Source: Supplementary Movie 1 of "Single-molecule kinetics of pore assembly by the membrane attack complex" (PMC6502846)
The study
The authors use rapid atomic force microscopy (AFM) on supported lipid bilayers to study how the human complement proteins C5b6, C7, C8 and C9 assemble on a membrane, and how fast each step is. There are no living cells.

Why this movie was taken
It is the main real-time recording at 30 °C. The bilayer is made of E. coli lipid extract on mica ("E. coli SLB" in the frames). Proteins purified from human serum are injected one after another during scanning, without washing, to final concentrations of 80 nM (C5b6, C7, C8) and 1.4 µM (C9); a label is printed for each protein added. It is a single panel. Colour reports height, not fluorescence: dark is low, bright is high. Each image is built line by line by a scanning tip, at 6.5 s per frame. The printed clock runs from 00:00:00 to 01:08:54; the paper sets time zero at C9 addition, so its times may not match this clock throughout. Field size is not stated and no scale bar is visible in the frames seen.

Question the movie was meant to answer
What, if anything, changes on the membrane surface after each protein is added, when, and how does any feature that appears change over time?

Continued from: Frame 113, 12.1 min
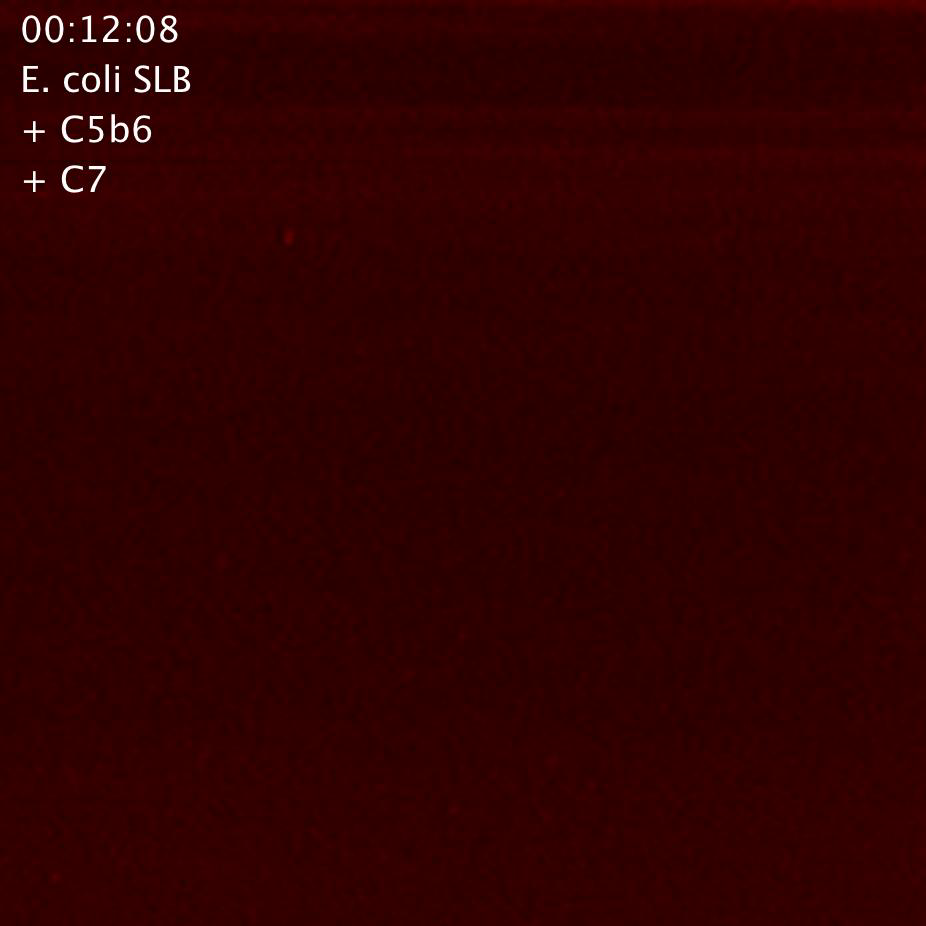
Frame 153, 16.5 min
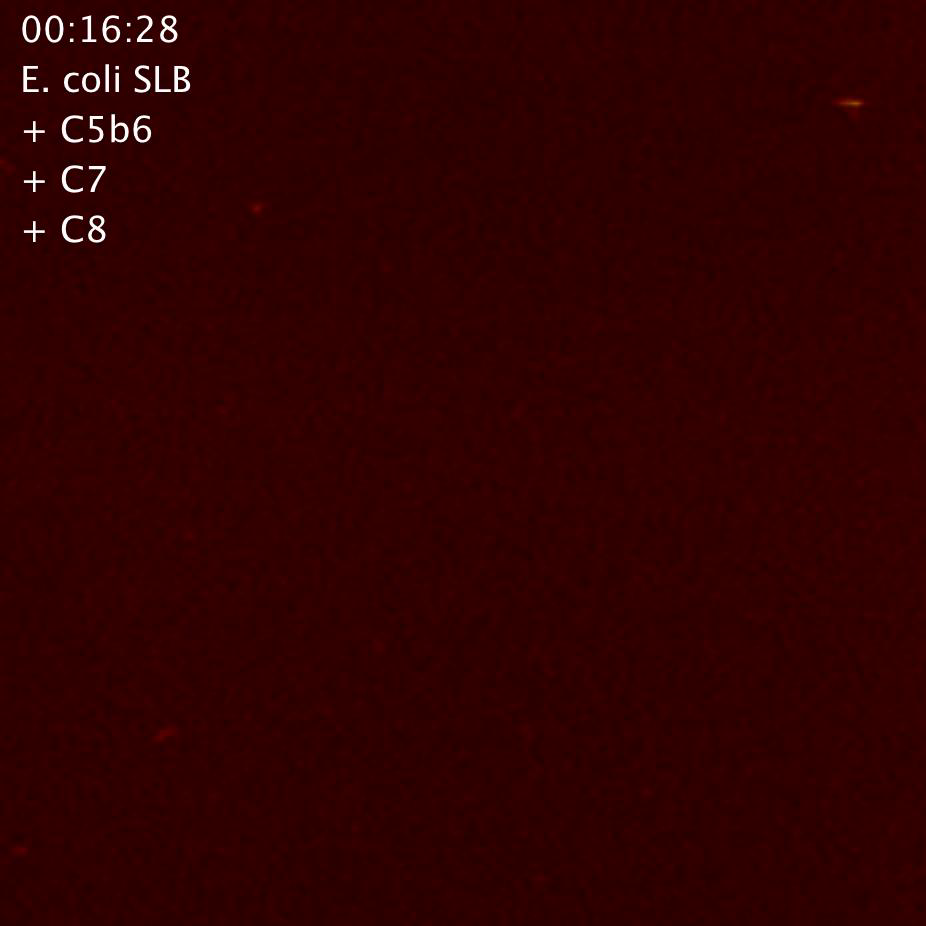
C8 has now had about four minutes to join the membrane, and no general crowd of lasting particles, arcs or rings has appeared. The label confirms that the earlier jolt was the C8 injection. In other work, C5b-8 pushes its first hairpins into the bilayer, so I suggested C8 might anchor the complex more firmly. If C5b-8 has formed here, that insertion is not enough to hold most copies still for the tip, and they are probably still sliding in the fluid lipid. Sparse binding or loss of C5b-7 in solution would look the same, and only C9 can tell these apart.

A few things do now stay put. Two specks drift together, keeping their spacing, so they are fixed material. A third becomes clear at about 13.7 min and keeps its place. At 15.8 min a much taller, ragged particle appears on lipid that had carried at most a faint trace, and it is found at the same site in the scans that follow, though often as a thin streak. It could be a stalled C5b-8 or an aggregate of the earlier proteins; in the paper's 37 °C recording, solid particles also settle before C9. Other brief streaks come and go within a scan or a few, and may be mobile molecules caught by the tip.

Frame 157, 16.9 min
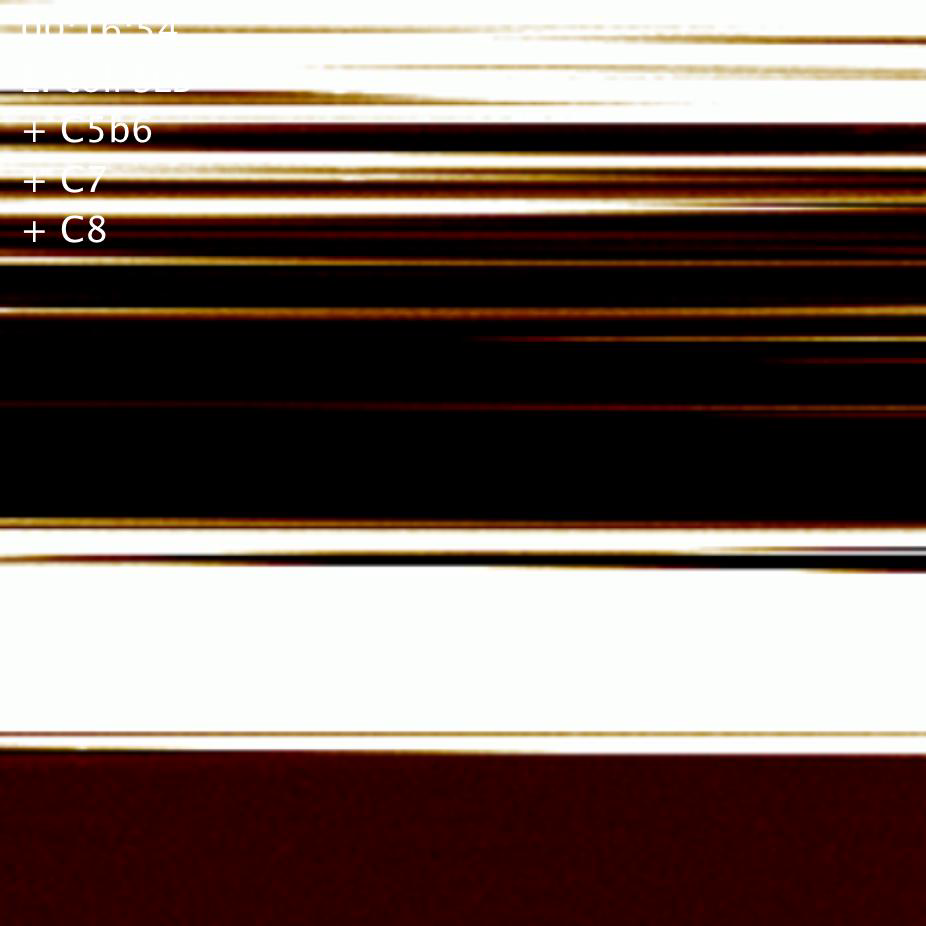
The membrane is probably meeting C9 now. Violent height swings like those at the earlier injections dominate this scan, far too extensive to be protein growth, but the label still stops at C8, so C9's arrival is not confirmed. The only readable membrane, a strip near one edge, is smooth and has no arcs or rings. It may have been scanned before C9 mixed or reached the lipid, so it says nothing yet about assembly speed.

If C9 is in, its planned 1.4 µM is about 17 times the C5b-8 components, close to the 18 or so copies a full ring needs. Any C5b-8 sliding in the lipid should now nucleate C9, whose inserted hairpins could make the complexes still enough to image.

In the calm start of the scan 13 s earlier, the ragged particle that settled at 15.8 min was still in place, and a fainter speck lay near it at the field edge. Both were therefore on the membrane before C9 could have acted.

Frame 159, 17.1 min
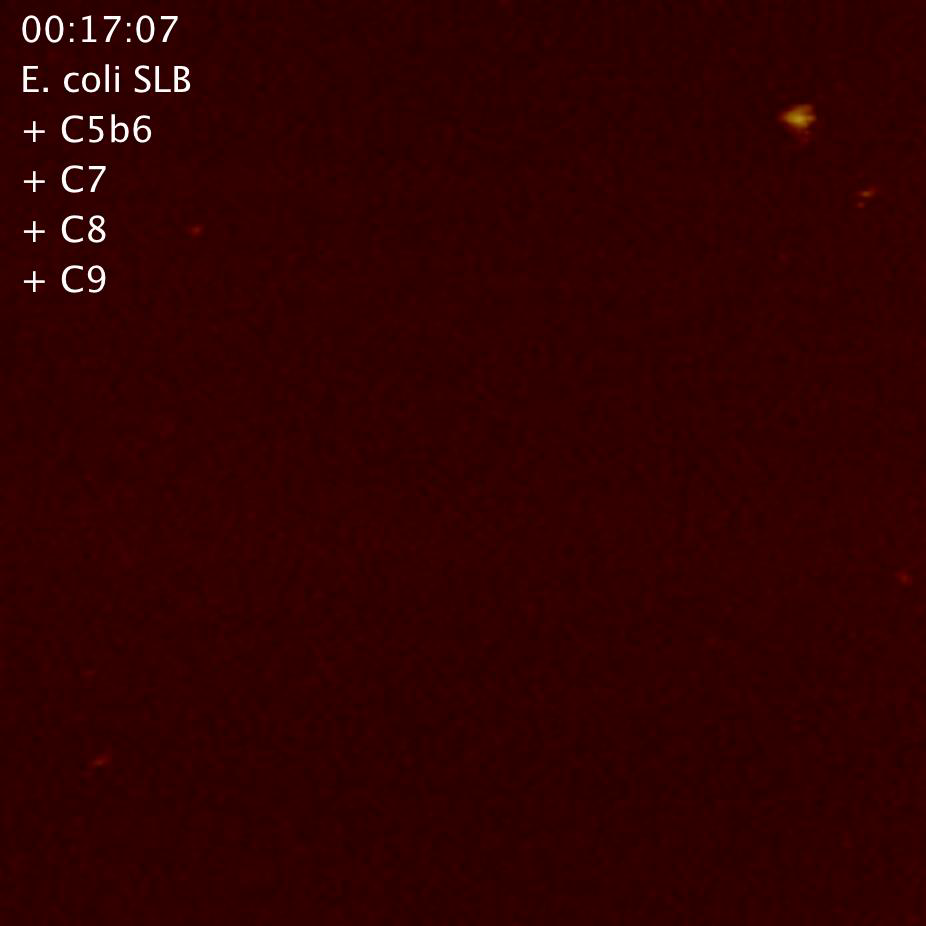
C9 is now in, as the label confirms, but no arcs, rings or crowd of particles has appeared on the membrane within about 20 s of the start of that injection. The lipid has come through the jolt smooth and unbroken, so any C5b-8 present is probably still sliding too fast to image. Incomplete mixing could explain the delay. So could a slow first step, in which C5b-8 must capture a C9 and that C9 must unfurl its hairpins into the lipid before the next can add. A longer lag would favour that second explanation, because C9 should be plentiful once mixed.

One particle stands taller than the few faint specks, but it is ragged and solid, with no ring or central opening. The jolt moved the scanned patch only slightly: this particle, its fainter neighbour and two older specks all fit one small shift. It is therefore probably the particle that settled before C9, not a pore C9 has just built, and is more likely an aggregate or stalled complex.

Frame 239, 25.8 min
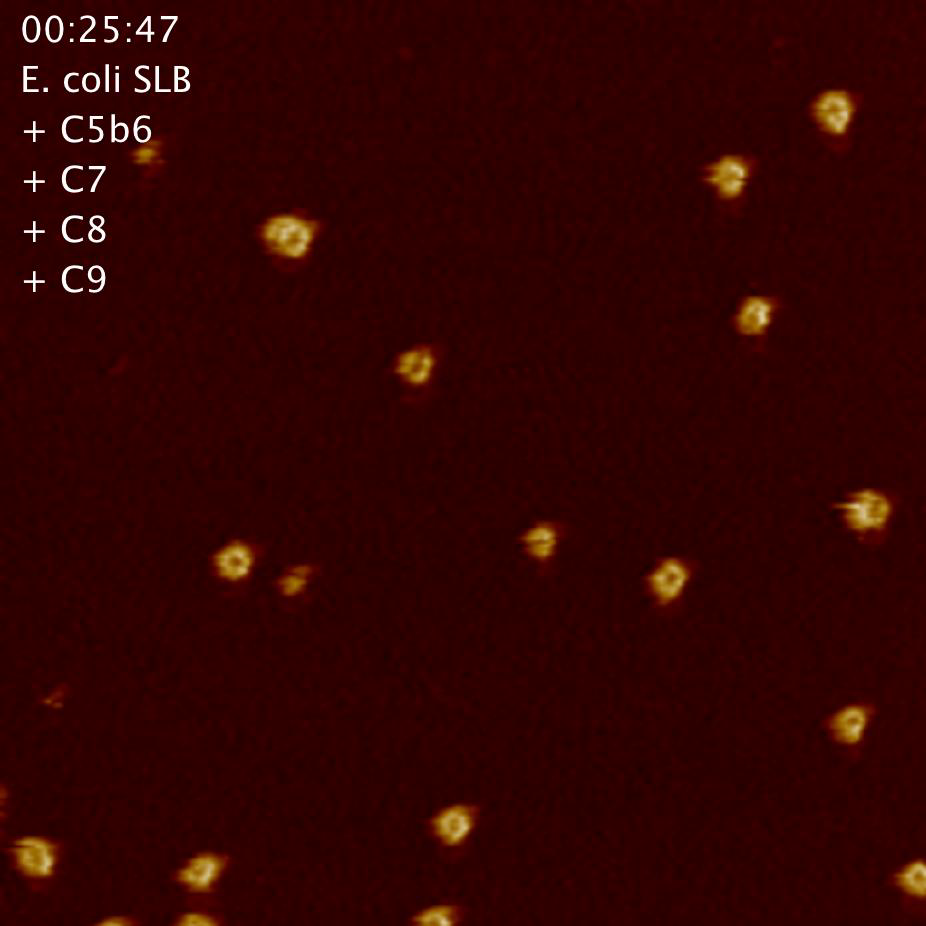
C9 is now building pores: ring-shaped particles with a central opening, as expected of the membrane attack complex, have appeared one after another across the lipid. The first site is bare at 17.3 min, holds a ragged particle at 17.6 min and shows an opening from 17.8 min, so C9 needed only about a minute. The field has since filled to about seventeen raised particles, counting those cut by the edge. So working C5b-8 was present, probably sliding unseen as I suspected, although without washing some could still arrive from solution.

The staggered starts suggest that nucleation is the slow, chance step, probably the first C9s inserting. Once growth takes hold, some rings finish within half a minute and others take one to two minutes, while two sites stay faint specks for a minute or more first. A few faint or ragged sites remain unfinished. The first ring has not widened since it appeared, fitting a barrel that closes and stops. Most finished rings drift together, so inserted hairpins probably hold them, whereas some immature assemblies shift by up to one or two ring widths between scans.

The tall ragged particle that was present before C9 collapsed to a trace, fitting an aggregate or contaminant. Its fainter neighbour, also there before C9, apparently became a ring, so some early specks may have been nascent assemblies.

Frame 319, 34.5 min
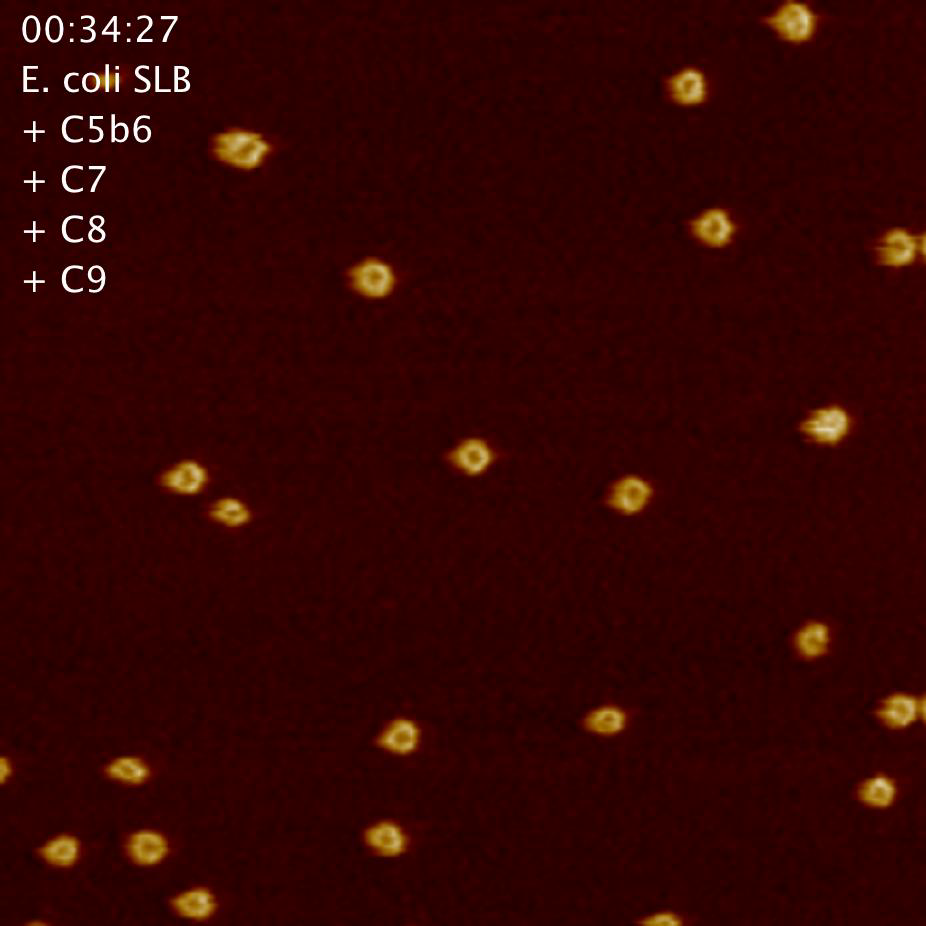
Pore formation is slowing as the remaining assemblies mature. Only one new site clearly starts on visible bare lipid and completes: it shows as a trace at about 28.6 min, a raised particle by 29.0 min and a ring with an opening by 29.2 min, although some later scans still show it notched or filled. Most of the other additions entered as the sample drifted. The faint partner of an earlier ring stayed small until about 28.0 min and was a ring by 28.4 min, so growth stays quick once begun. Fewer starts may mean that usable C5b-8 is running low, perhaps with C9 falling too, or only chance among few events. One faint trace stayed unfinished for about six minutes, perhaps a stalled complex or contaminant.

Completed rings persist without obvious widening, fitting closed barrels. Two ragged, immature assemblies each shifted by about half a ring's width early on and then held their place, and another ring jumped similarly near the end. The tip may have nudged them, with later C9 insertion perhaps steadying the first two.

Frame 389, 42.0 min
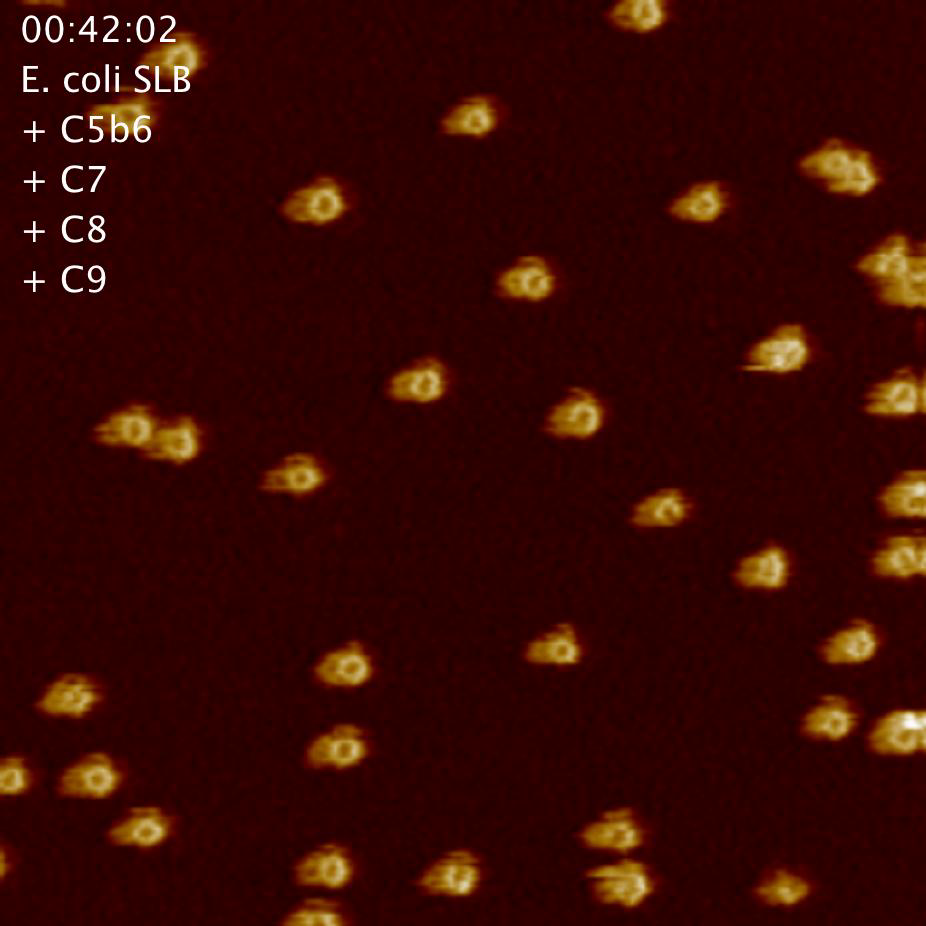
The membrane is still nucleating new pores, so the slower spell before did not mean that usable C5b-8 was exhausted. At least three assemblies grow from traces on lipid that had been bare, two of them raised within about 78 s. One shows growth midway: a trace at 36.0 min is a small arc by 36.4 min and a horseshoe by 38 min. Single scans sometimes read it as closed, but the gap is plainly open again at 40.3 to 40.5 min, and its raised volume is still about half that of finished neighbours. That fits C9s joining an open end and then pausing before the barrel seals. Unfinished shapes remain rare beside finished rings, so starting probably still limits the rate.

Not every new ring is a new assembly. One appears at nearly full size within 13 s, at 40.5 min, just as a particle that had paused elsewhere leaves, so a finished pore probably slid in. Another ring slides about half its width toward a neighbour at 36.4 min, then stays beside it. One probably separates from the elongated particle and later jumps again. Inserted hairpins therefore restrain pores without fixing them in the lipid.

The shared sideways broadening of every ring from about 41.5 min points to a changed tip, not wider barrels.

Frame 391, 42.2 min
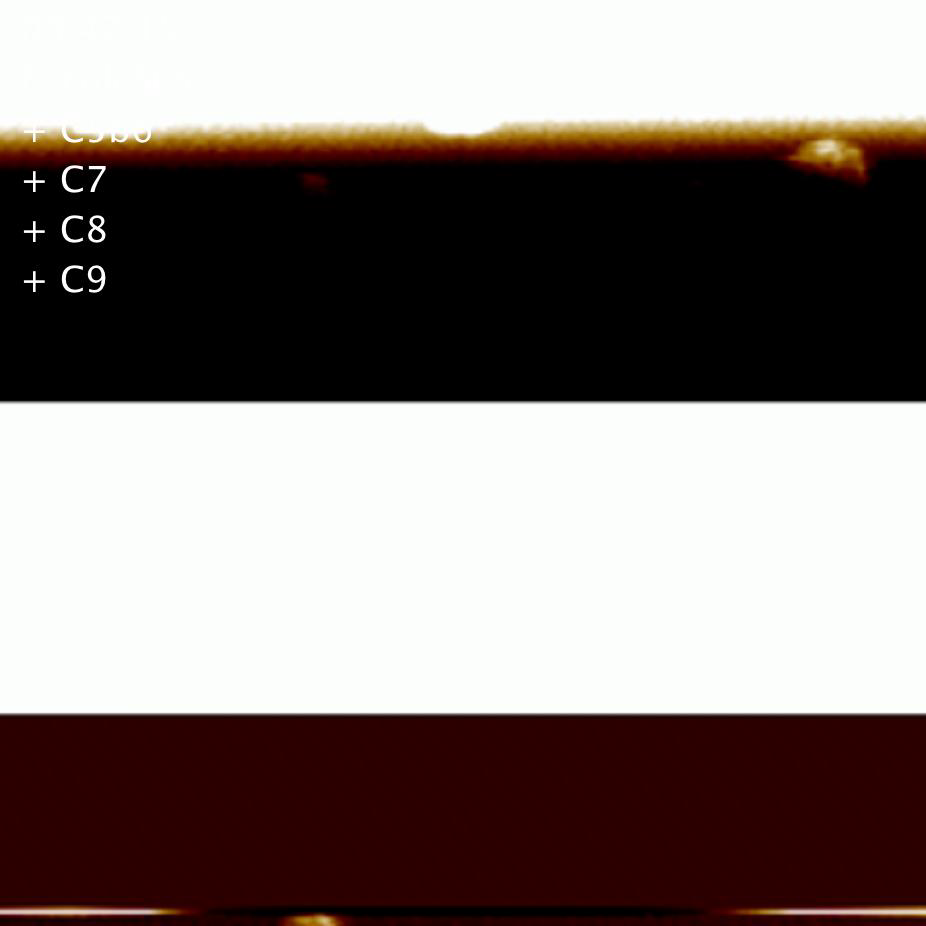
The pores probably did not change in these 13 s: the tip lost proper track of the membrane, and the huge height swings are far too large and abrupt to be proteins assembling or lipid rupturing. Where the surface can still be read, the complexes are where they were. The close pair of particles, traces of three nearby rings and the particle cut by the opposite edge all match their earlier positions, so membrane-inserted pores persisted in those strips.

The featureless band that previously held many rings does not show that pores were lost. It lacks even the lipid's usual grain, so the tip was probably off the surface there.

The swings resemble those at the injections, but no new component is named. More of a protein already present could have been added, or the operator may have lifted or moved the tip. If the same ring pattern returns, the patch survived; a different one would mean the field had moved, making pore counts before and after hard to compare.

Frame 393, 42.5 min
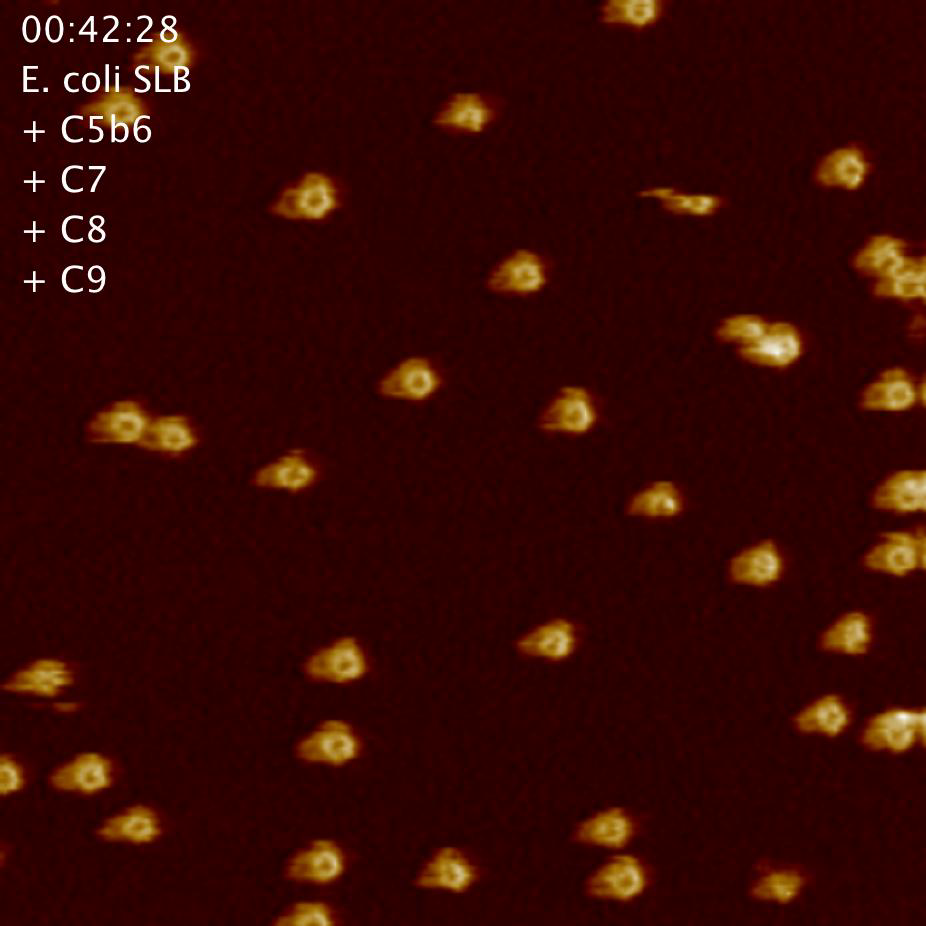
The pores have come through the disturbance: the lipid is again smooth and unbroken and carries close to forty raised complexes, most of them rings with a visible central opening. Nearly all lie where they were before the jolt, so this is the same patch. Rings also stand where that scan was blank, which confirms that the blank reflected loss of tracking, not loss of pores. Transmembrane β-barrels would be expected to survive such a jolt. No new protein is named, and 13 s without usable membrane images cannot date any new assembly.

Not every complex is firmly held. The close pair that was still touching in the disturbed scan is now a single ring, while the tall, solid-looking particle a few ring widths away has gained a neighbour it lacked before. Most simply, one finished pore left the pair and docked there. Another complex is sliced flat with a displaced sliver, and one is streaked with a detached fragment beside it, probably because they moved between scan lines. The tall particle itself may be crowded complexes or extra bound protein. The tail shared by nearly every ring still reflects the tip, not barrel shape.

